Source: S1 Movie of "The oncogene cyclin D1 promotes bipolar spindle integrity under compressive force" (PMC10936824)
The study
The authors compare human MCF10A breast epithelial cells (diploid, non-transformed) that stably overexpress the oncogene cyclin D1 with control cells carrying only a puromycin resistance gene. They flatten dividing cells in a microfluidic device and film the mitotic spindle.

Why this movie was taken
It is the control example of the compression assay. One control cell at metaphase was pre-treated with the proteasome inhibitor MG132 to prevent anaphase entry. A vacuum-controlled PDMS device lowers over about 4 min to a final height of 5 µm, and compression is then held for 70 more minutes. Two panels show the same field: left, a transmitted-light view (apparently phase contrast, from its look and the Ph3 objective; not stated for the movie); right, microtubules labelled with SiR-tubulin, spinning disk confocal, apparently a single plane. The printed clock is in min:sec, from -1:15 to 75:27; zero is presumably compression onset. Early frames are labelled "before compression". Frame interval not stated. Scale bars 5 µm.

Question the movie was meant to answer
How do the shape and organisation of a control cell's metaphase spindle respond, if at all, to sustained compression?

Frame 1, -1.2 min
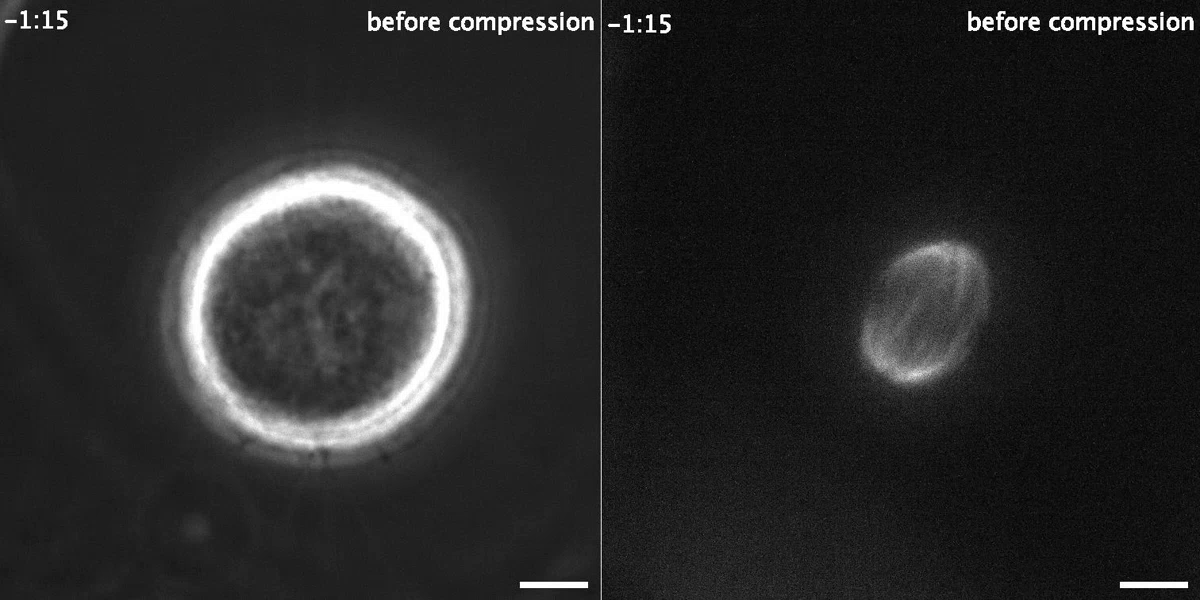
This MCF10A control cell is held in metaphase, with its spindle already assembled before any load arrives. In a spindle of this kind, microtubules from two poles attach to kinetochores, overlap at the midzone and reach toward the cortex as astral fibres. Motors and crosslinkers slide and bundle them while tubulin keeps exchanging, so spindle length reflects a balance of forces rather than a fixed scaffold. MG132 stops the proteasome from degrading securin and cyclin B, so anaphase should stay blocked and later changes are not those of normal mitotic progression, although the arrest itself could contribute to them.

The cell has rounded up, as mitotic cells do when a tense actomyosin cortex works against internal pressure; its nearly circular outline, about 19 µm across with a thick bright phase halo, fits a tall, uncompressed cell. SiR-tubulin shows one compact bipolar spindle, roughly 12 µm long and 8 µm wide, with bundles converging toward two opposite ends and little visible astral signal. The chromosomes are not clearly resolved, so the metaphase plate is inferred. One time point cannot show whether the spindle was stable.

Flattening to 5 µm, less than this spindle's width, will probably squeeze it directly. The test is whether it widens, lengthens, or loses pole focus, and whether it then holds a new shape.

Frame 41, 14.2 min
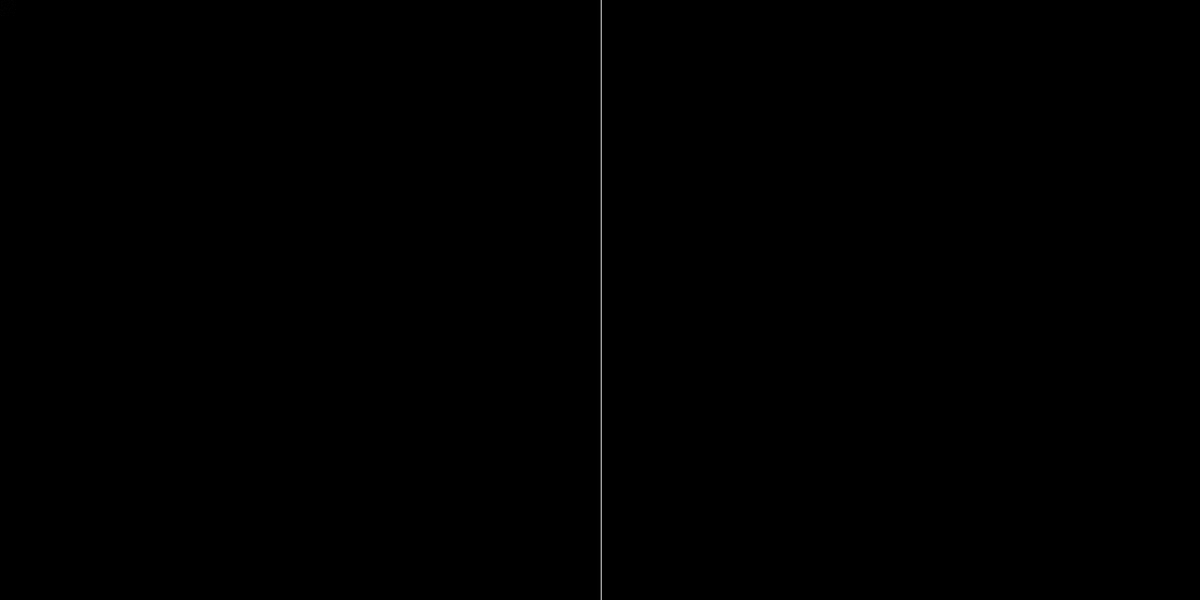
The cell and its spindle show no response over this interval, because the movie gives no new view of them. The same pre-compression image is held with its printed clock at -1:15, and then both panels go blank. The nominal 14.2 min is therefore not a reliable time under load, and the last known state is still a rounded, uncompressed metaphase cell with a compact bipolar spindle.

The blank should not be read as microtubule loss. Depolymerisation would remove the SiR-tubulin signal but leave the cell visible in transmitted light, and even a burst cell would leave debris and a lit background. It is probably an editing or acquisition gap around the start of compression.

How the spindle takes up the load remains open until the cell reappears.

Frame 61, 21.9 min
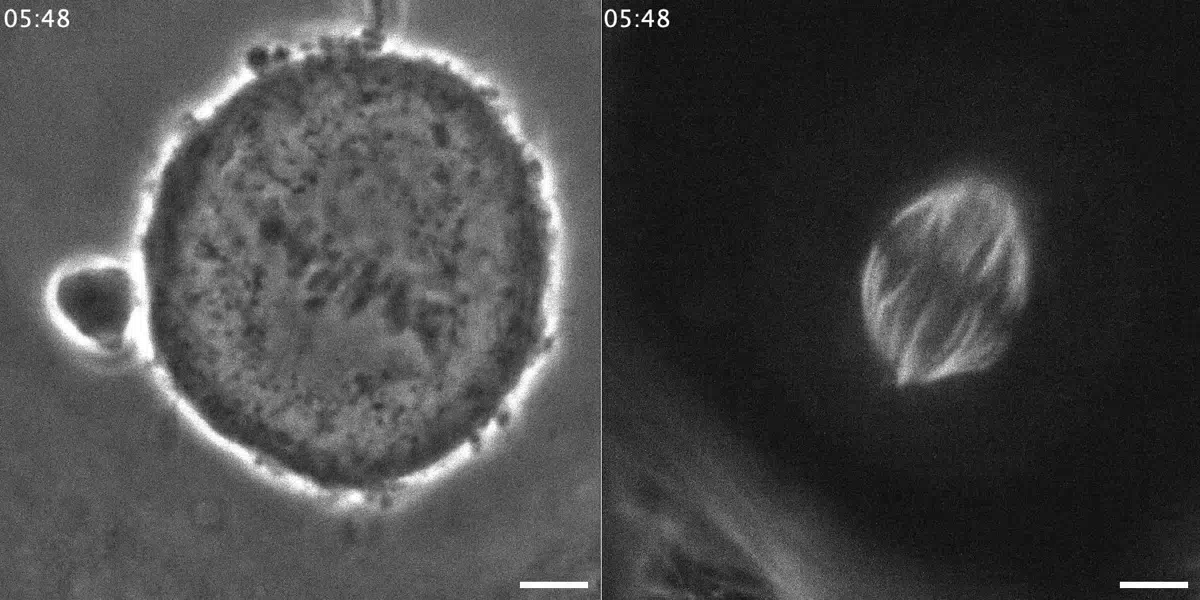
The cell has been flattened, and its spindle has grown wider and longer while staying bipolar. The printed clock reads 5:48, about 2 min after the device should have reached 5 µm. The cell has spread from about 19 to 32 µm across; a 5 µm thick disc of that width holds about a sphere's former volume, so cytoplasm has mostly been displaced sideways.

SiR-tubulin shows a spindle about 17 by 12 µm, up from 12 by 8. Squeezing probably pushed the bundles apart, as they now look separate. The lengthening may need sliding or microtubule growth, though levelling of a tilted spindle could contribute. One pole is still pointed; the other is blunt, perhaps splaying or only partly in the plane.

Chromosomes now form a visible plate across the equator, supporting metaphase with no anaphase. The rounded protrusion beside the cell could be a pressure-driven bleb or a separate fragment. The blank hid the transition, so I cannot say whether widening preceded lengthening.

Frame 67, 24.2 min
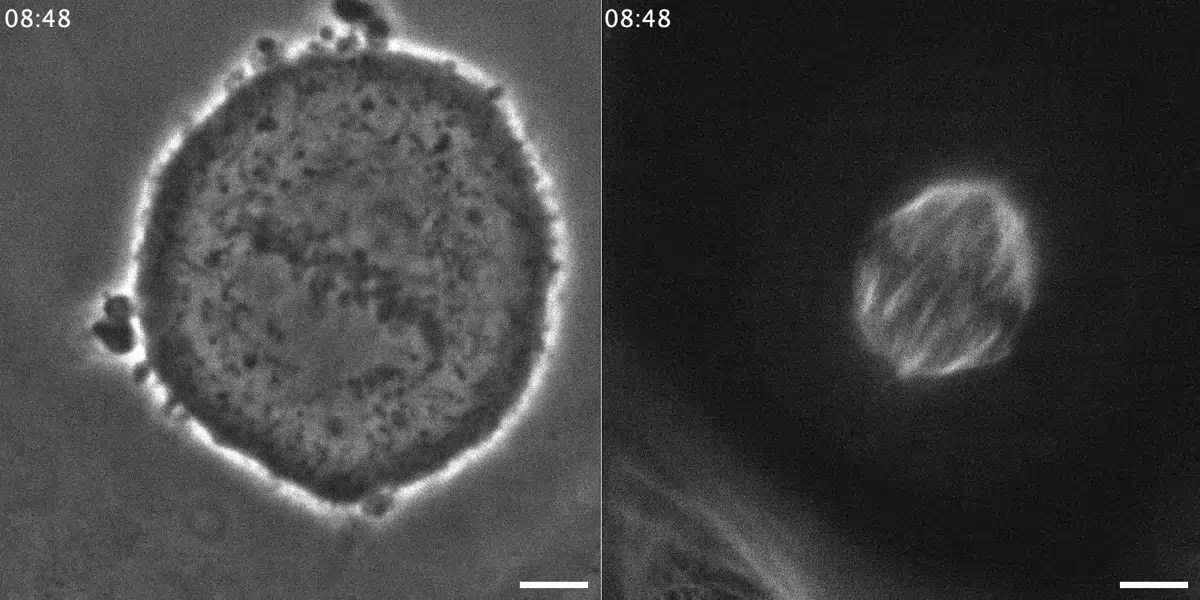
The spindle is still yielding under load, but now mainly sideways. Between 5:48 and 8:48 it widens gradually by a little under 1 µm, to about 13 µm. Pole-to-pole length holds near 17 µm, within measurement uncertainty, giving a rounder barrel. The bundles probably spread apart because crosslinks rearrange more slowly than the cell flattens, though continued settling of the device could contribute. The blunt pole stays broad and the other keeps only a small tip, consistent with loosening pole focus. A single irregular, bent chromosome plate still crosses the equator, so there is no anaphase.

The protrusion breaks into lobes and shrinks to a small remnant against the cell over 3 min, which favours the bleb reading over a separate fragment. In other cells, actin and myosin reassemble beneath bleb membrane and pull it back; that probably happens here, but actin is unlabelled. The cell is also still spreading: its outline gains about 5% in area. Cortex and device have therefore not quite come to balance, and spindle and cell are broadening together.

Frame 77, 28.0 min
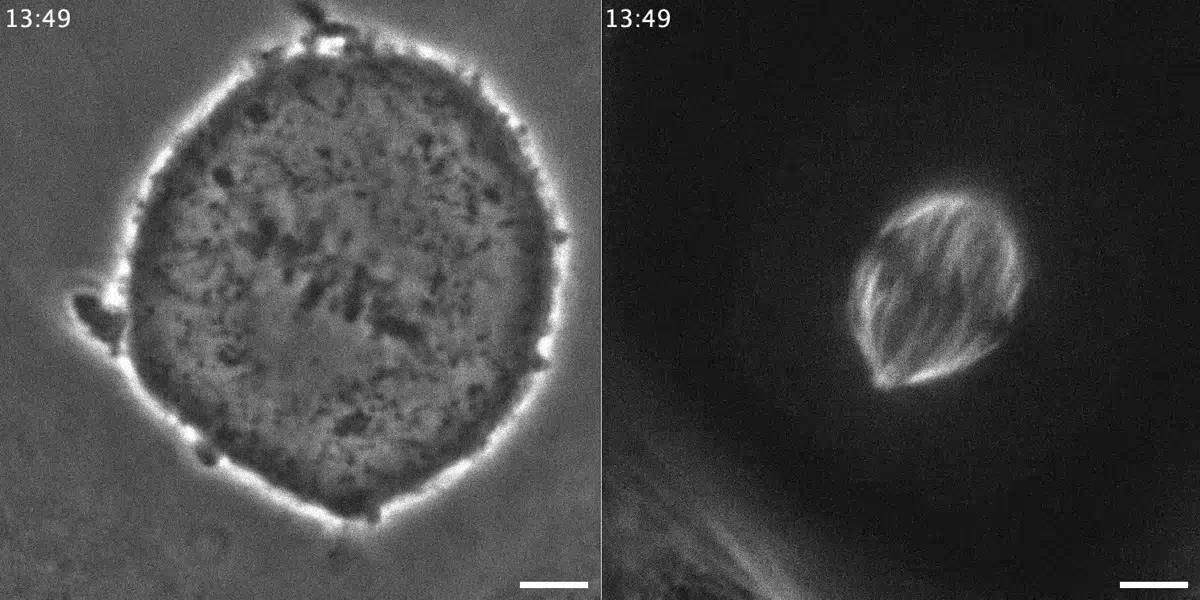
The spindle has stopped spreading and now seems to be reorganising under steady load, chiefly at one pole. From about 10:19 the SiR-tubulin bundles at the pole that had kept only a small tip converge to a sharper point, and this persists to 13:49. Length stays near 17 µm, while width eases back by up to about 1 µm to roughly 12 µm. Dynein with NuMA and minus-end-directed kinesin-14 are known to gather minus ends, so they are probably refocusing this pole and drawing the array in; its movement into the confocal plane could look similar. The opposite pole stays broad, so general loss of pole focus now fits only that end.

The chromosome plate straightens, and several chromosomes appear as separate rods lying roughly along the spindle axis, consistent with opposed kinetochore pulling in a wider plate. They remain in one plate, so there is no anaphase.

Small blebs keep appearing and shrinking, suggesting local cortical failure and repair, and the older remnant has enlarged again rather than finished retracting. The cell outline still widens slowly, by about 4% in area, so the spindle narrows while the cell around it continues to relax outward.

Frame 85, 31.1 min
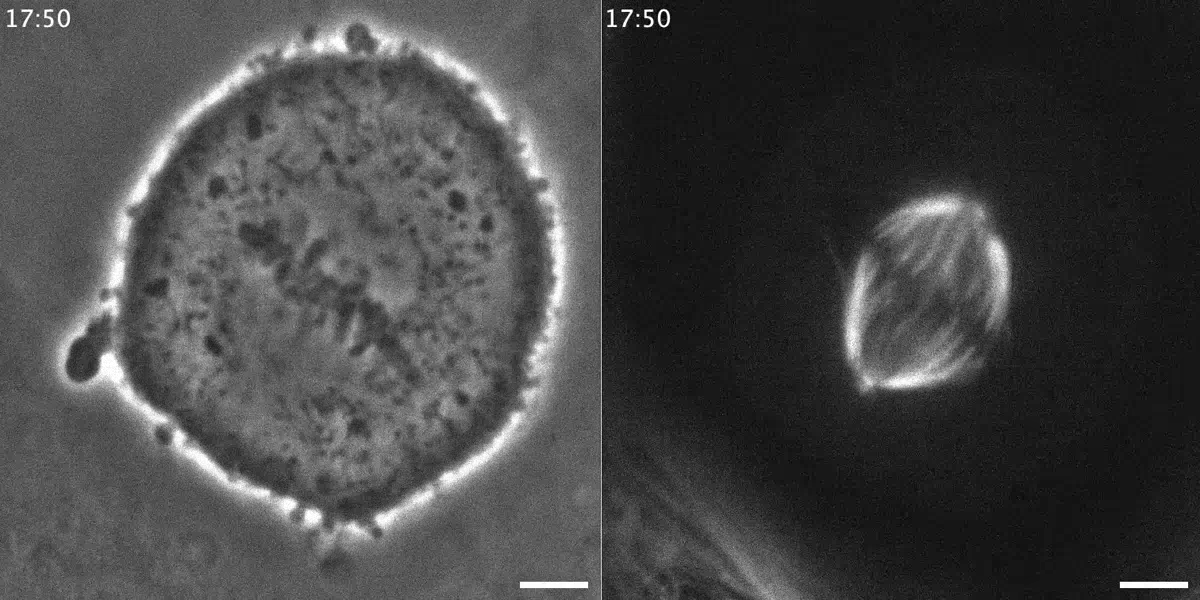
The spindle keeps nearly its full size under load, but it rearranges its bundles and begins to turn, so it resists further flattening without being static. From 13:49 to 17:50 it stays about 17 µm long and 12 µm wide, while the chromosome plate swings by about 10° within the cell. The sharpened pole opens into a blunter corner with a small bright tip, so its refocusing was partial or brief. Bundles at the opposite end begin to slope toward one side, perhaps the start of a focus there, though a shift in focal plane could do the same.

SiR-tubulin now concentrates along the spindle's flanks and in two half-spindles, with a weaker band between them that matches the chromosome plate. This fits kinetochore fibres ending on chromosomes; more bundling or a change of optical section could make them clearer. A faint fibre outside one flank from 17:19 may be an astral or stray microtubule. Astral fibres reaching the cortex could also supply the torque for the turn, but this is a guess.

The plate remains single, with no anaphase. Small blebs come and go within about a minute, while the old protrusion swells into a rounded, narrow-necked lobe, so cortical repair there remains incomplete.

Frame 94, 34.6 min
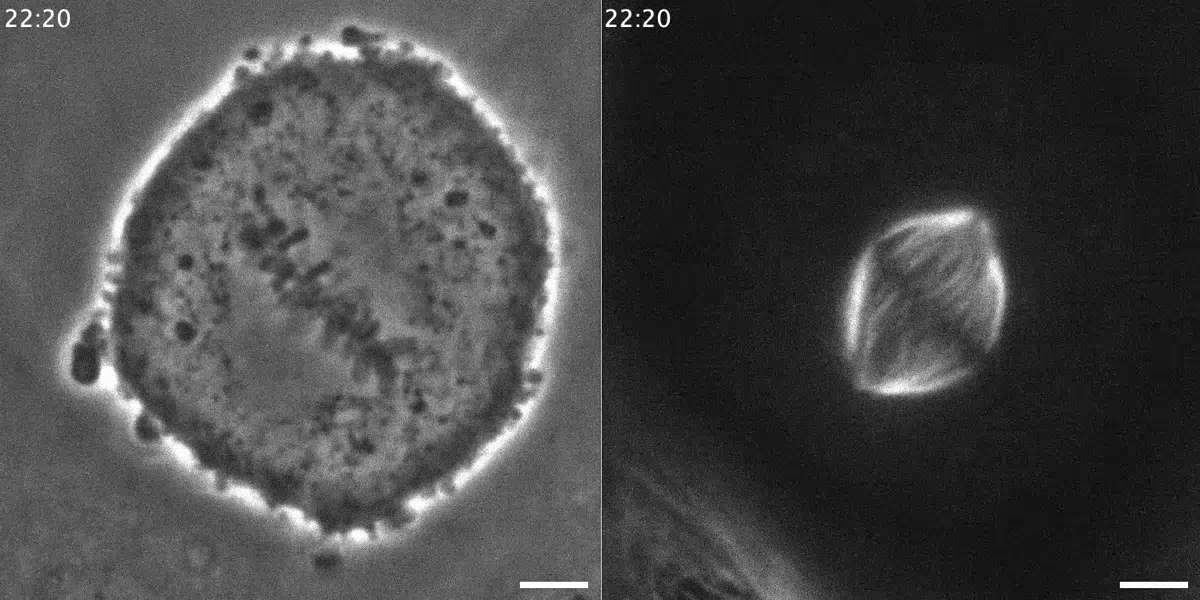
The spindle keeps its bipolar form under load while its bundles gather into a more ordered, diamond-like array that is turning and slightly shortening. From 17:50 to 22:20, fibres at the once broad pole increasingly slope toward a single corner, which supports the earlier suggestion of a focus forming there. Minus-end motors and crosslinkers are probably drawing these ends together, although a focal shift remains possible. The opposite pole loses its small bright tip and remains a blunt corner, so refocusing is not symmetric. Pole-to-pole length falls by just under 1 µm, to about 16 µm, at unchanged width, so part of the initial lengthening is being given back.

Chromosomes now line up as a straighter row of short rods, and this plate has turned about 10° further within the cell. The SiR-tubulin gap along it becomes more continuous between the two half-spindles, which fits paired kinetochore fibres balancing across a wider plate. The chromosomes show no poleward separation, as expected with MG132.

The faint outer fibre disappears, so it was transient or left the plane. Small blebs still come and go while the old lobe persists, so the cortex keeps being locally remodelled; the cell outline widens only slightly.

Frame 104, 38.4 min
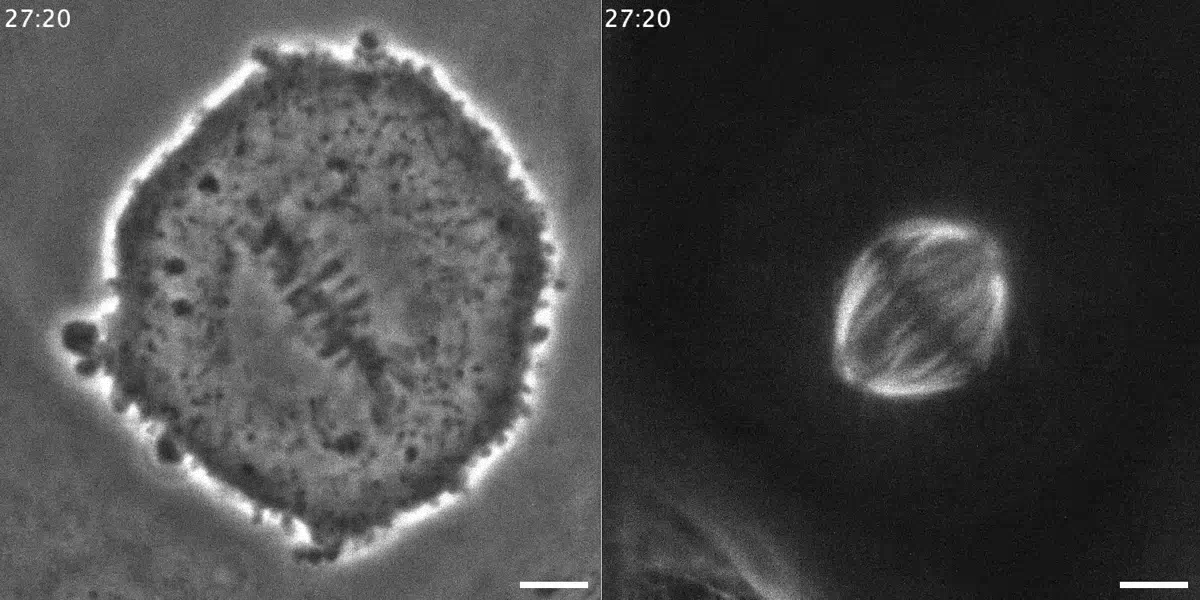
The spindle loses some of its diamond shape and relaxes toward a rounder barrel, so the focusing I described was not a lasting recovery. Both corners are still distinct at 22:20. From about 24:51 the pole away from the neighbouring interphase cell opens into a broad arc, while the other keeps a small corner. Length stays near 16 µm, with at most a slight gain in width, so fibre ends are probably spreading at one pole rather than the whole spindle collapsing. Spindle and plate also seem to turn together by several degrees, which could shift that pole's focus out of the optical section.

The chromosomes resolve into a ladder of parallel rods, clearest around 25:52–26:21, with kinetochore-fibre-like bundles on either side. They remain one plate, so bipolar attachment apparently survives the loosening.

At the cortex, the old lobe stretches into a bent finger by 23:21 and rounds up again by 25:52. Its membrane is clearly still deformable, but the cell spreads no further.

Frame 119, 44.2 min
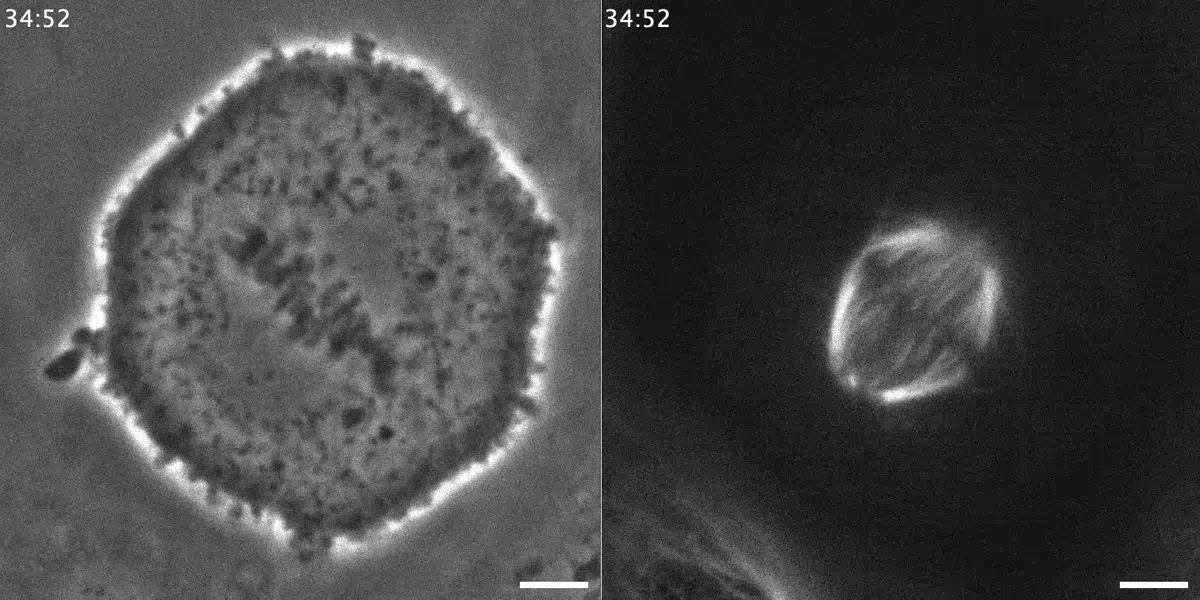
The spindle keeps its overall form under load, but its outer bundles come apart at the pole that had kept a corner. Until about 28:51 the flanking bundles nearest the neighbouring interphase cell still nearly meet. From 30:52 the two draw apart, and by 34:52 their ends sit about 2–3 µm from each other. A small bright spot, clear from about 28:20, stays at the end of one bundle throughout. That spot may be a centrosome, but no marker shows this; its persistence argues against a passing bright fibre end. Crosslinking by dynein–NuMA is probably not holding all minus ends together, although bundles converging above or below this optical section would look similar. The opposite pole remains broad.

Spindle length stays near 15–16 µm, with no clear trend, and the turn of the plate pauses or slightly reverses. The chromosomes remain a single ladder of rods, so bipolar tension and the anaphase block apparently persist. The SiR-tubulin gap along the plate becomes less distinct while the plate does not change, so that gap is a weak guide to attachment.

The old lobe stretches into a finger at 33:52 and shortens within a minute, while other blebs appear and disappear.

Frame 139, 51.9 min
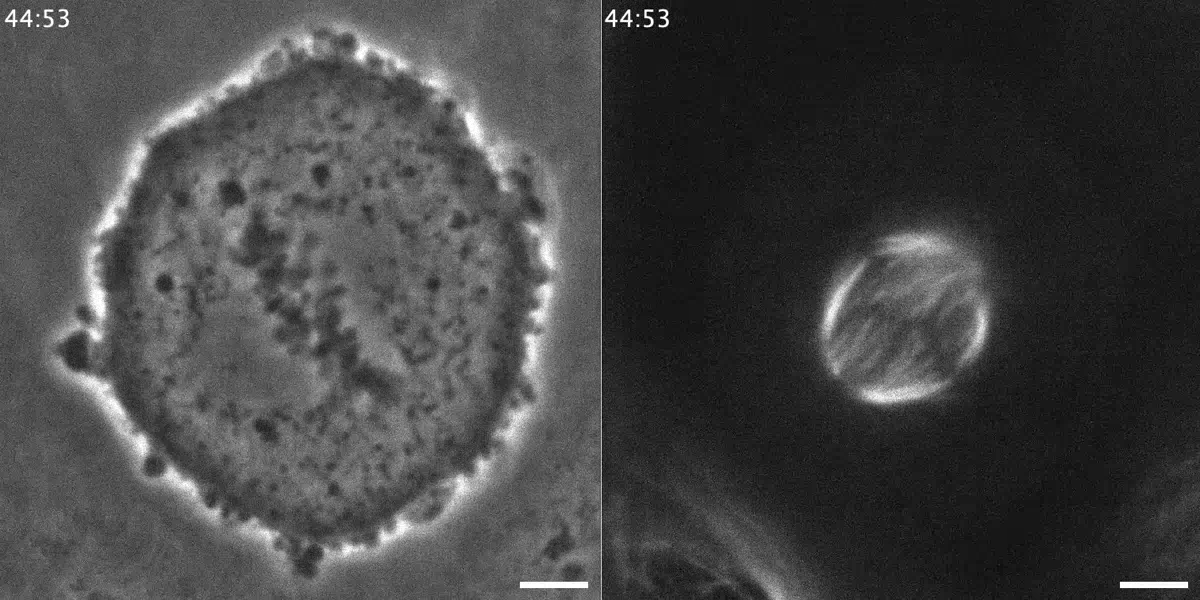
The spindle keeps its size and two poles under load, but it loses angularity as its outer bundles bow into arcs. Minus ends at the pole away from the interphase neighbour seem to regroup: fibres lean toward a corner there from 39:53 to 43:23, yet by 44:53 that end is rounded again. Motor-driven gathering is probably still active but fails to hold a focus, though a focal shift could mimic this. At the other pole the flanking bundles stay apart, and the possible centrosome spot fades after 41:22.

The chromosomes remain one plate with no anaphase. One rod at its edge lies along the plate from 41:22, perhaps an outer chromosome with tilted arms. The SiR-tubulin gap along the plate returns by 44:53, supporting persistent half-spindles.

Blebbing becomes denser around the rim, and a large bleb at 43:23 is gone 90 s later, so local cortical failure and repair continue without further spreading. More dark, roughly 1 µm bodies appear outside the spindle, perhaps vesicles or lipid droplets coming into focus; their identity is unknown.

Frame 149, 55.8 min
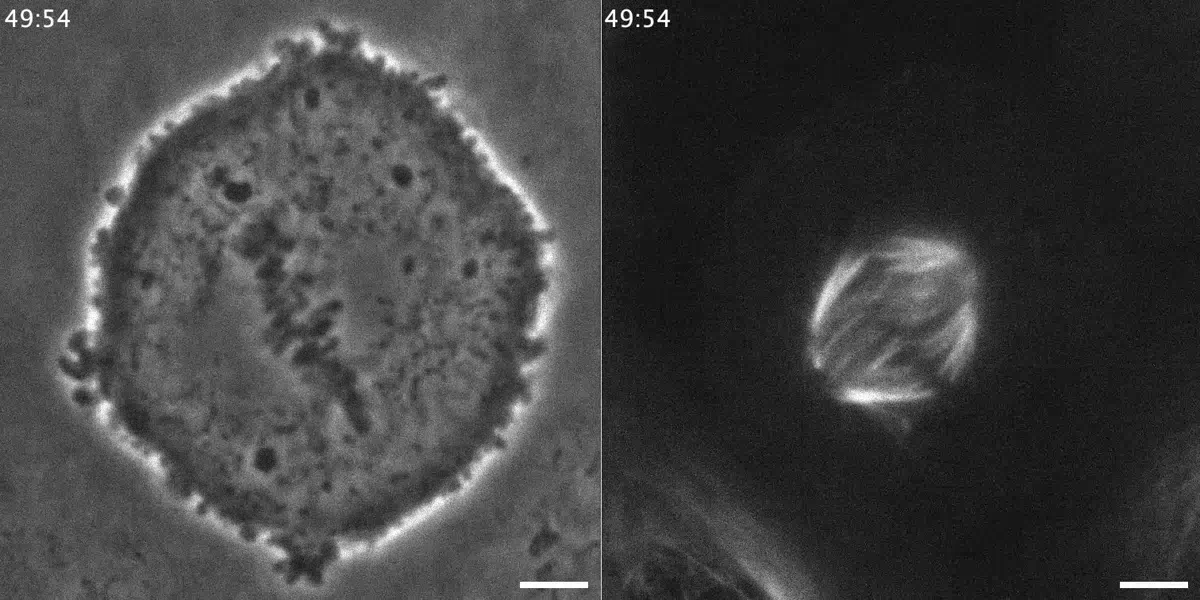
The spindle keeps its overall size but is losing lateral cohesion, as its outer bundles fray into separate strands. By 48:54–49:54 the flank on one side of the equator has split into several bundles, short fibres splay outside the neighbouring flank, and the array is less rounded than at 44:53. Weaker crosslinking is a likely cause, though a focal shift could contribute. The pole facing the interphase neighbour stays open, with a small spot again beside one bundle end.

One fibre leaves the flank at 45:54, reaches about 8 µm toward the cortex by 47:24 and is gone by 47:54. It is probably an astral microtubule that grew and then shortened or left the plane; contacts of this kind could pull on the spindle.

The spindle starts to turn again: plate and fibres swing together by roughly 10°. An edge chromosome also swings and extends its end, which may mean a less firmly balanced attachment there, but the rest of the ladder moves as one. The chromosomes remain one plate with no anaphase.

Blebs about 3 µm long appear at 45:54 and 47:24 and vanish within a minute, while cell diameter changes little.

